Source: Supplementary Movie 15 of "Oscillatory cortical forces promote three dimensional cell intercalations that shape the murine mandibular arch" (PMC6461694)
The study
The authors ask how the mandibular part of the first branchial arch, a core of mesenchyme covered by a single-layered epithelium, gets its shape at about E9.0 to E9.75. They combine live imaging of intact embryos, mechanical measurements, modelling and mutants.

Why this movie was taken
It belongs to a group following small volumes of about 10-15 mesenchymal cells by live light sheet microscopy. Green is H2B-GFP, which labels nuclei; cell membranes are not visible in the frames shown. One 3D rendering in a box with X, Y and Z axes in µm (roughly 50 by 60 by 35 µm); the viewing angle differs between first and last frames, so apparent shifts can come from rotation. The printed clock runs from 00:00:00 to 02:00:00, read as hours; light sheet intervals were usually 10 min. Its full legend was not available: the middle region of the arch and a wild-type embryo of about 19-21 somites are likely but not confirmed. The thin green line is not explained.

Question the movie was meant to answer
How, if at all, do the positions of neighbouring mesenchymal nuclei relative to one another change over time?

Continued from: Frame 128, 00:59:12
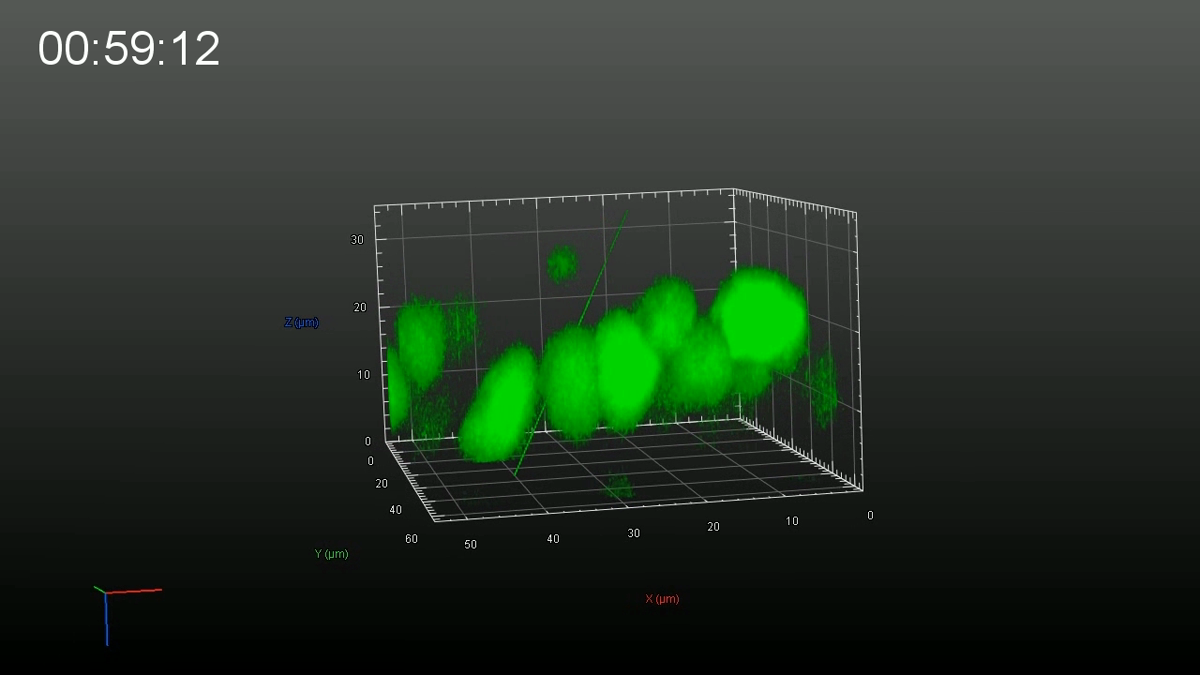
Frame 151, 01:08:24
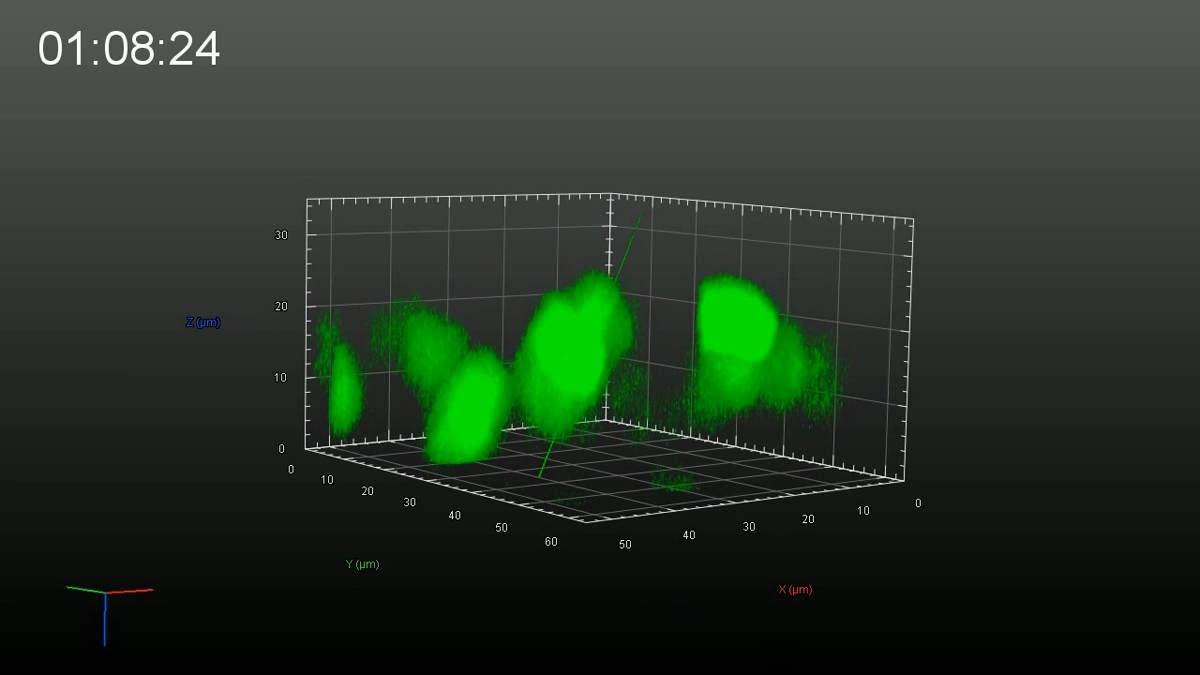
The mesenchyme still moves through the imaged volume toward low Y, losing a cell there and gaining one at the high-X, high-Y corner. The last remnant of the second upper nucleus disappears by clock 01:00:48. At the opposite corner a sparse patch of H2B-GFP becomes compact, then enlarges abruptly at 01:04. Rotation should not produce that sudden gain, so this cell has probably moved further in. A newly separated sister is unlikely, since no mitotic figure or partner is seen.

Inside the group, cells also shift relative to one another. In three steps near 01:00, 01:04 and 01:08 the dim nucleus above the bright one slides about 6 µm toward it across the view, while the oblique and dim middle nuclei move only 1-1.5 µm. The bright nucleus meanwhile rises further. Their centres close from about 12 µm at 00:52 to 8-9 µm. That could be cells squeezing together, local shear, or nuclei moving within their cells; without membranes no change of contact can be claimed.

The entering nucleus then passes in front of the bright one as the view turns, which is overlap and not intercalation. The same turn hides the dim middle nucleus and widens the gap to the large one. The oblique nucleus keeps its tilt.

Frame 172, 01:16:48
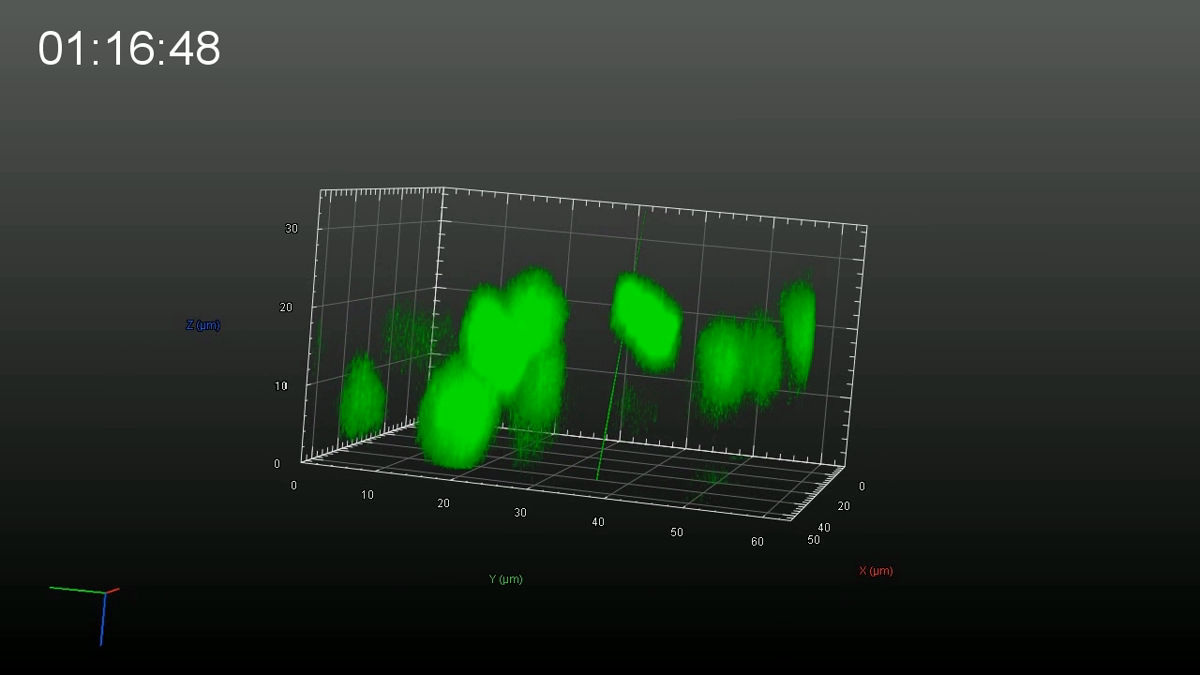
The mesenchymal cells still show no demonstrable neighbour exchange, although one nucleus appears to travel right across the group. The nucleus that recently entered at the high-X, high-Y corner moves clear of the bright one by clock 01:10:00, crosses the large one and stands beyond it by 01:14:00. It is the nucleus nearest the viewer, and its steady sweep in step with the turning view is parallax, not migration between neighbours. The bright group also opens gradually into two upper nuclei with a dimmer one beneath, again without mitotic chromatin.

Beneath the parallax the interior cells keep drifting toward low Y, by about 0.5-1.5 µm at each of the steps near 01:12 and 01:16.

At 01:12:00 the large nucleus abruptly changes from blunt and straight-sided to a narrower oblique ovoid, as a new volume appears. Its straight side faced the interior of the volume, not a crop face, so clipping does not explain it; the nucleus may have turned or been reshaped, or the signal may have been imperfect. The lower bright nucleus also looks rounder and less tilted from here, so its elongation cannot be judged from one angle.

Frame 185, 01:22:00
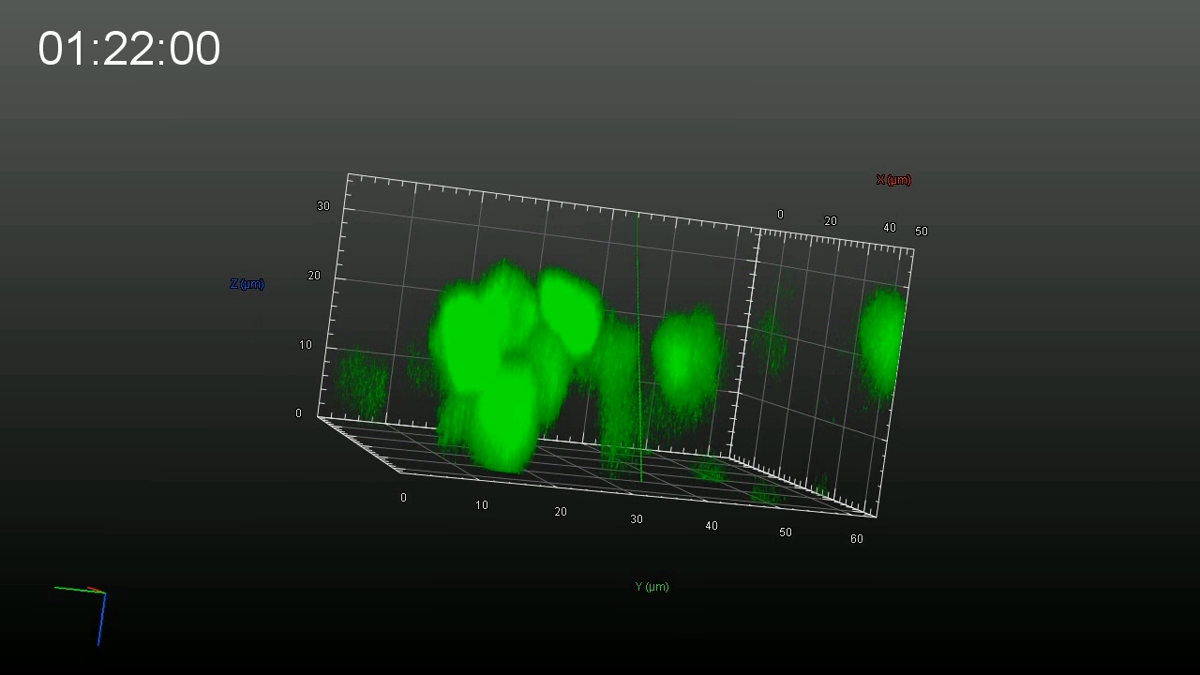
The mesenchyme keeps advancing toward low Y, by about 0.5-1.2 µm near clock 01:20, and appears to bring more chromatin into the imaged volume at its edges while the interior cells keep their arrangement. At 01:20:00 a sparse H2B-GFP patch below the bright group abruptly becomes a tall, dim column lying against the high-X face, and faint chromatin signals appear near the floor and beside the small nucleus at the low-Y end. The slow turn could uncover hidden nuclei, but should not fill them in so suddenly. Tissue movement or embryo drift across the crop boundary is the likeliest cause. A general brightening is less likely, since the dim pair toward the other end barely changes. The timing again fits volumes about four clock minutes apart.

The rest is mainly parallax. The large oblique nucleus closes on the bright group, the dim pair merges into one outline, and the lower bright nucleus swings beneath the upper ones, all gradually and at nearly constant height. None shows new contact or intercalation. No mitotic chromatin is visible. The column is probably a cropped slice, possibly with a dim nucleus behind the group adding to its top.

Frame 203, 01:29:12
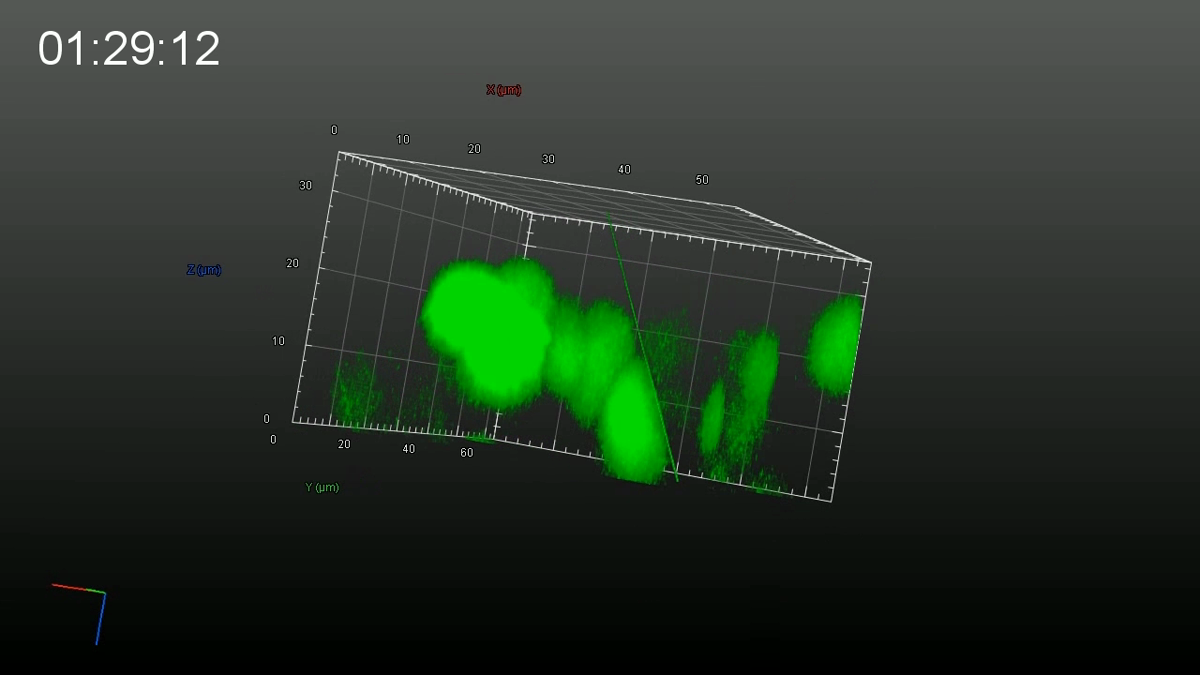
The mesenchymal cells keep their arrangement here; nearly every change of spacing is parallax, with small shared steps of up to about 1.3 µm near clock 01:24 and less near 01:28. A small narrow nucleus appears beyond the lower bright one by 01:28:00. It is the small nucleus of the low-Y, high-X corner, which passed in front as the view turned; it need not have squeezed between neighbours. The dim pair sweeps across the column and behind the lower bright nucleus, and by 01:29:12 one of its members stands beside the dim middle nucleus of the old row. The two look like a pair but lie some 20 µm apart in depth. The upper bright nuclei likewise merge only by overlap. No mitotic chromatin is visible.

The lower bright nucleus still tilts against Z, which keeps real elongation likely in that cell, while its bright neighbours do not lean the same way from here. The narrow nucleus and the column both lie against the high-X face and are probably cropped, so their tilt says little about cell orientation. The column now shows a brighter upper body above sparse signal, so it may be one blurred nucleus or two stacked cells.

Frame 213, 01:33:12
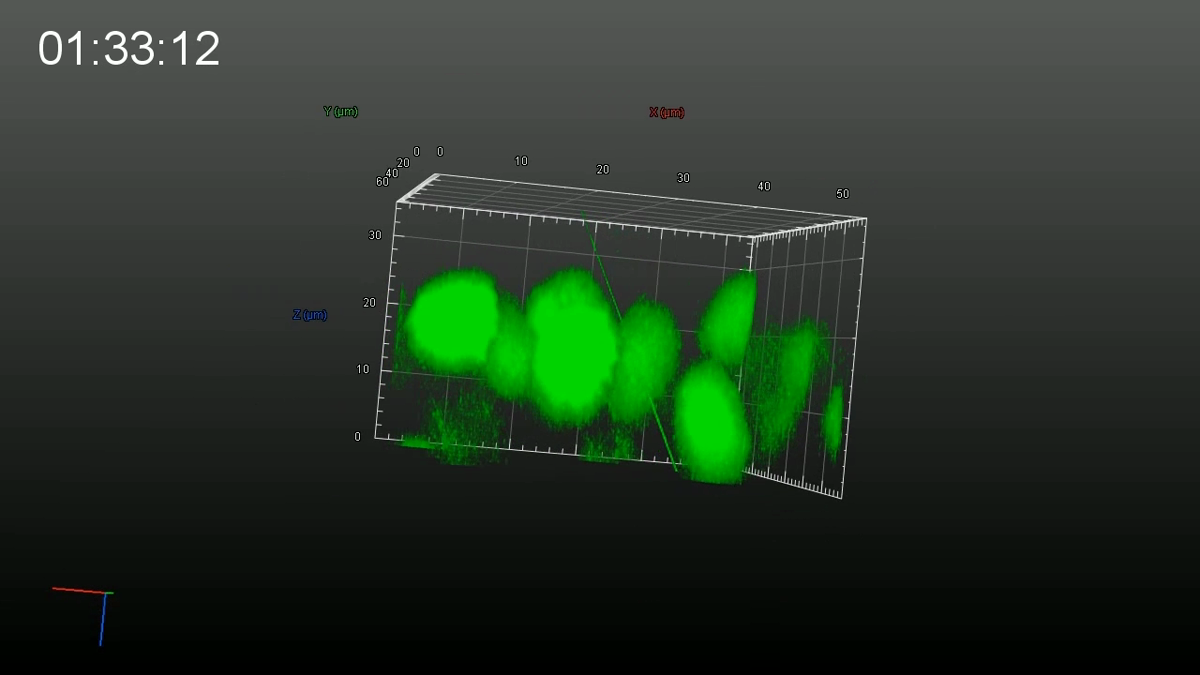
The mesenchymal cells keep their places here, and the apparent reordering is again parallax. One of the two dim nuclei passes behind the bright group and emerges on its far side, while the other, the dim middle nucleus of the old row, stays between the bright group and the lower bright nucleus. The narrow nucleus crosses the column, and the nucleus at the high-X boundary sweeps over both to sit above the lower bright one. These crossings are gradual, at nearly constant height and in step with the turn, so no cell has intercalated. The bright group parts into one nucleus and a taller, lobed body, probably two interphase nuclei overlapping in depth; no mitotic chromatin is visible.

From this side, both the boundary nucleus and the narrow one end flat against the high-X face, so they are probably cropped slices of larger nuclei. The lower bright nucleus remains oblique, so its elongation still looks likely. The shared step near 01:32 is under about 1 µm, but the view faces along Y, the direction in which the group has been moving, so further advance would be nearly invisible here.

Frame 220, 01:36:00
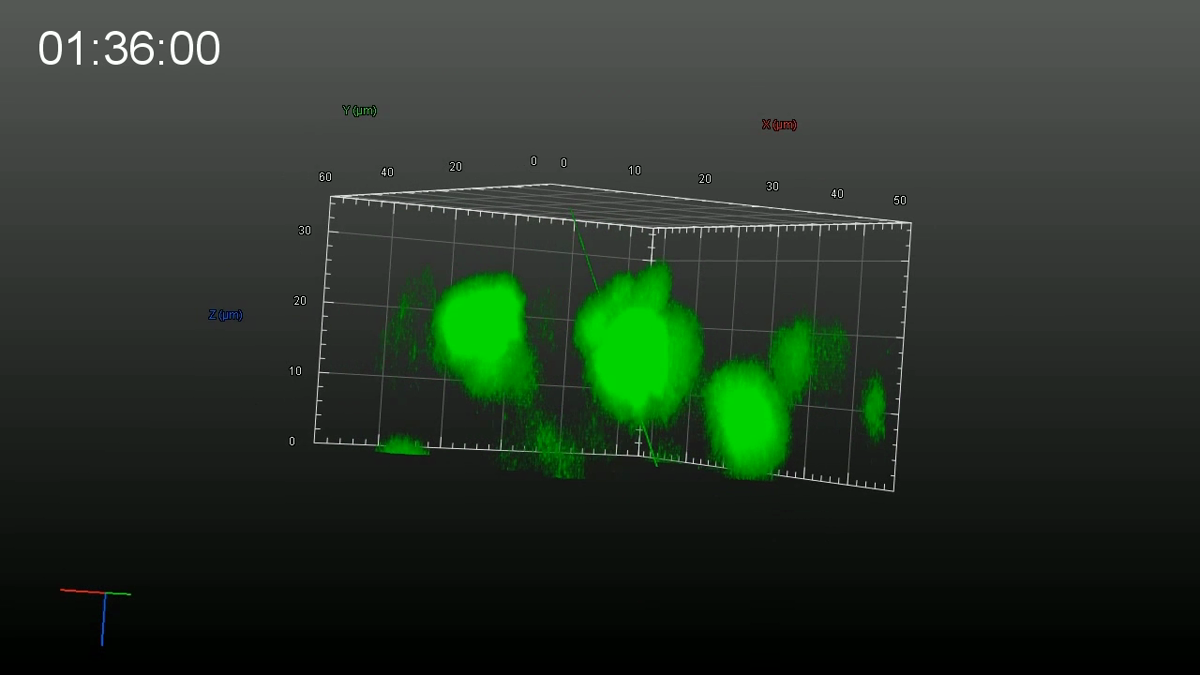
The mesenchymal cells show no rearrangement in these three clock minutes. What looks like crowding and separation is gradual parallax at nearly constant height. The gap beside the bright group opens because one dim nucleus swings beneath the neighbouring bright nucleus, while the dim middle nucleus slips out of view against the group. Neither change shows cells losing or gaining a neighbour. Only in the last frame, at 01:36:00, do the interior nuclei step together, by about 0.5-1.5 µm, with the upper nucleus of the bright group moving most. The movement through the volume therefore continues, with slight differences between cells.

The turn does support two earlier guesses. The tall, lobed body opens progressively into overlapping upper and lower nuclei, without condensed chromatin, so it is probably two interphase cells. The boundary nucleus moves behind this group while staying close to the same vertical corner of the volume, as expected of a cell cropped there rather than one intercalating.

The column also shortens into a compact nucleus with sparse H2B-GFP signal separating beside it. Overlap therefore probably contributed to its apparent length, and at least two cells may be present, though the lower bright nucleus now hides part of it.

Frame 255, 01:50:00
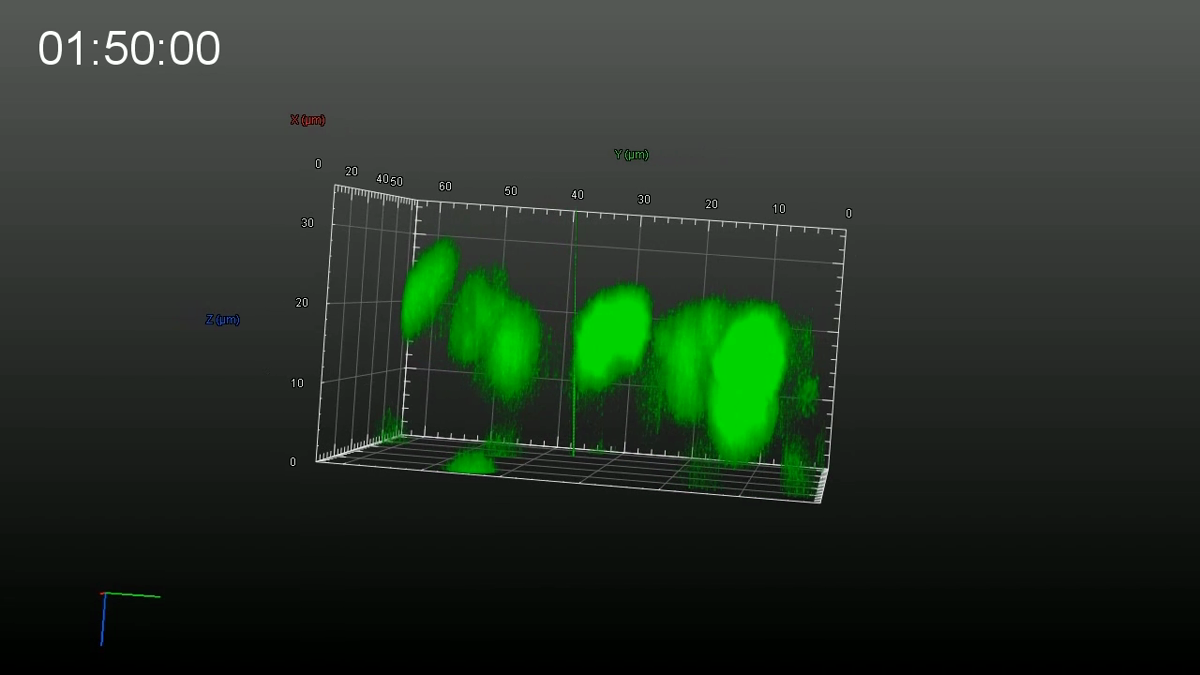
The mesenchymal cells keep their neighbours as far as these views can show, while the turn spreads the group along Y. Small shared steps of about 0.3-1 µm appear near 01:40 and 01:44, with none visible after that. A dim nucleus passes behind the nearer bright one and emerges beyond it by 01:45:12, while the two brightest nuclei at the low-Y end close into one tall outline. Both changes are gradual, at nearly constant height, and need no intercalation. The boundary nucleus keeps its corner throughout, supporting a cropped cell.

Beside that dim nucleus, sparse H2B-GFP signal gathers into a compact second nucleus between about 01:40 and 01:45. It lies close to where the other member of the earlier dim pair should be, so the turn has probably brought the two side by side again, rather than a new cell entering or a cell dividing. No mitotic chromatin appears. Another dim body shows beside the bright group from 01:40; whether it was merely hidden before is unclear. The small nucleus at the low-Y end fades to sparse signal. It is a thin slice against the high-X face, now seen through its thinnest dimension, so the changed angle probably explains this.

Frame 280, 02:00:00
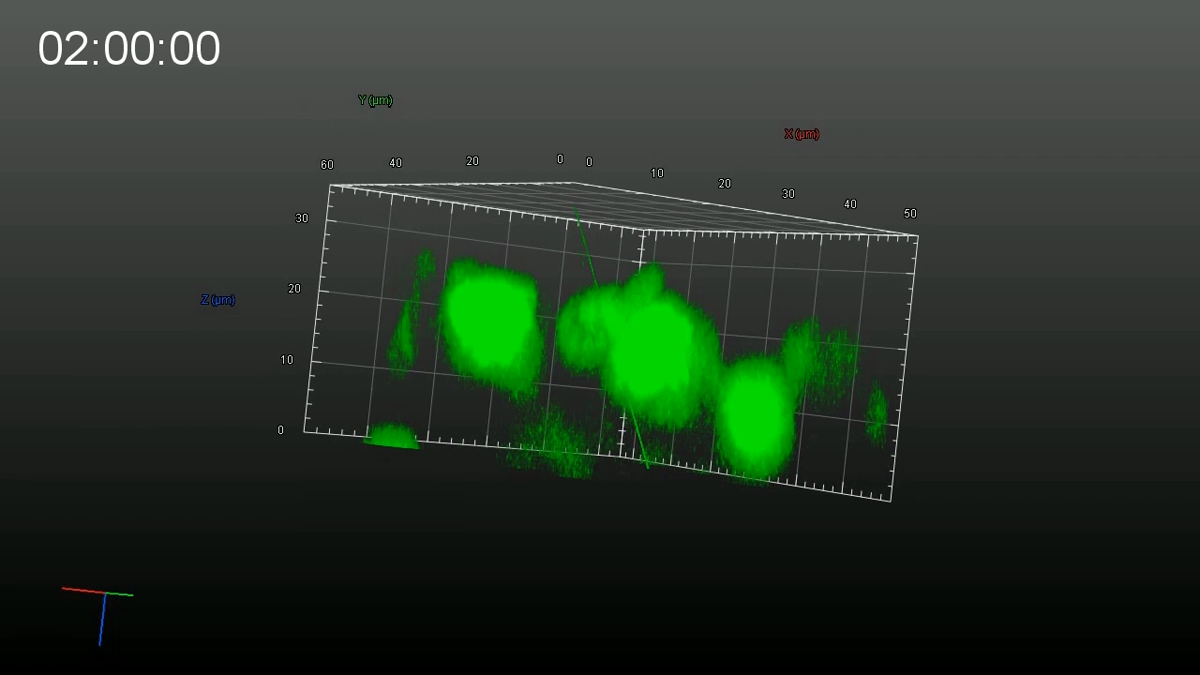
The mesenchymal cells make one last visible step, at clock 01:52:00, then the display shows the same volume from different angles until the end. In that step most nuclei move only about 1 µm or less, while the upper nucleus of the bright group shifts about 1.4 µm and the isolated bright nucleus becomes rounder and fuller below. That cell's nucleus has probably turned or been reshaped between volumes. Stillness over the last eight clock minutes is therefore no evidence that the tissue stopped.

The boundary nucleus passes in turn behind that bright nucleus and the next, while the tall low-Y outline opens into two smooth nuclei. These gradual crossings are parallax, and the opening confirms two overlapping cells, without mitotic chromatin.

Across two hours the interior nuclei have been carried together about 20 µm through the volume, mainly toward low Y, and the ones that can be followed have not swapped places. They have shifted by several micrometres against one another: the bright nucleus of the original pair ends about 6 µm higher relative to both the oblique nucleus and the large one. Division is not seen. Whether such slippage changed cell contacts needs labelled membranes and drift-corrected tracks.

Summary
The mandibular arch is a core of mesenchyme under a single-layered epithelium, and it can change shape by dividing its cells, deforming with neighbours intact, or letting cells slip past one another. Here H2B-GFP reports only nuclei; membranes, adhesions and matrix are unseen. The main event is collective: the interior nuclei are carried about 20 µm through the imaged volume, about 7 µm toward high X, mostly in the first 45 minutes, and about 20 µm toward low Y throughout. The turning view hides this, especially when it faces along Y. The cells that vanish between about 00:45 and 01:01, two upper nuclei and a bright one, lie against the low-Y face they were moving toward; a nucleus fills out at the high-X, high-Y corner near 01:04. I recognised no division; in so few cells over two hours that says little about proliferation. Most apparent crossings are parallax. The display changes about every four clock minutes, but one volume is held from 00:16 to 00:28 and the last from 01:52, so the clock is only approximate.

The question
Nuclear positions change in two ways. Most of the movement is shared, at roughly 13 µm per hour by the printed clock, and could be tissue advance, embryo drift or both. On top of it, spacing changes by several micrometres: the bright nucleus of the original pair rises about 6 µm relative to both the oblique nucleus and the large one, and the nucleus above it closes from about 13 to 8 µm before easing back to about 10. The four central nuclei nevertheless stay closest to one another, 8-16 µm apart, from 00:12 to about 01:28, and the large nucleus keeps its side of the group. So the movie shows neighbours slipping against one another, but no completed swap among the cells that can be followed. Exchange of cell contacts is neither shown nor excluded, and cells at the edges enter and leave too soon to judge.

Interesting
First, the relative slippage is concentrated: most of the bright nucleus's rise falls between about 00:44 and 01:16, and its approach to the nucleus above falls in the same period. It may be a step of intercalation, local shear, or nuclei shifting inside their cells. I am fairly confident of the displacement and unsure of its cause. Membrane labels over the same cells would decide it.

Second, the shared movement is large compared with the relative movement. If it is tissue advance, cells here flow as a cohesive group; if it is embryo drift, it carries no information about the tissue. Confidence in the displacement is high and in its origin low. Beads fixed in the agarose, or tracks measured relative to the epithelium, would separate the two.

Third, one nucleus leans obliquely at the start and still does at 00:59:12, with the lean mirrored when seen from the opposite side, so I think it is real rather than Z blur; it looks rounder from other angles later, while the large nucleus is nearly round. The cells may differ in polarity or local stress. Membrane and Golgi labels, deblurred imaging and laser ablation of neighbours could test it.

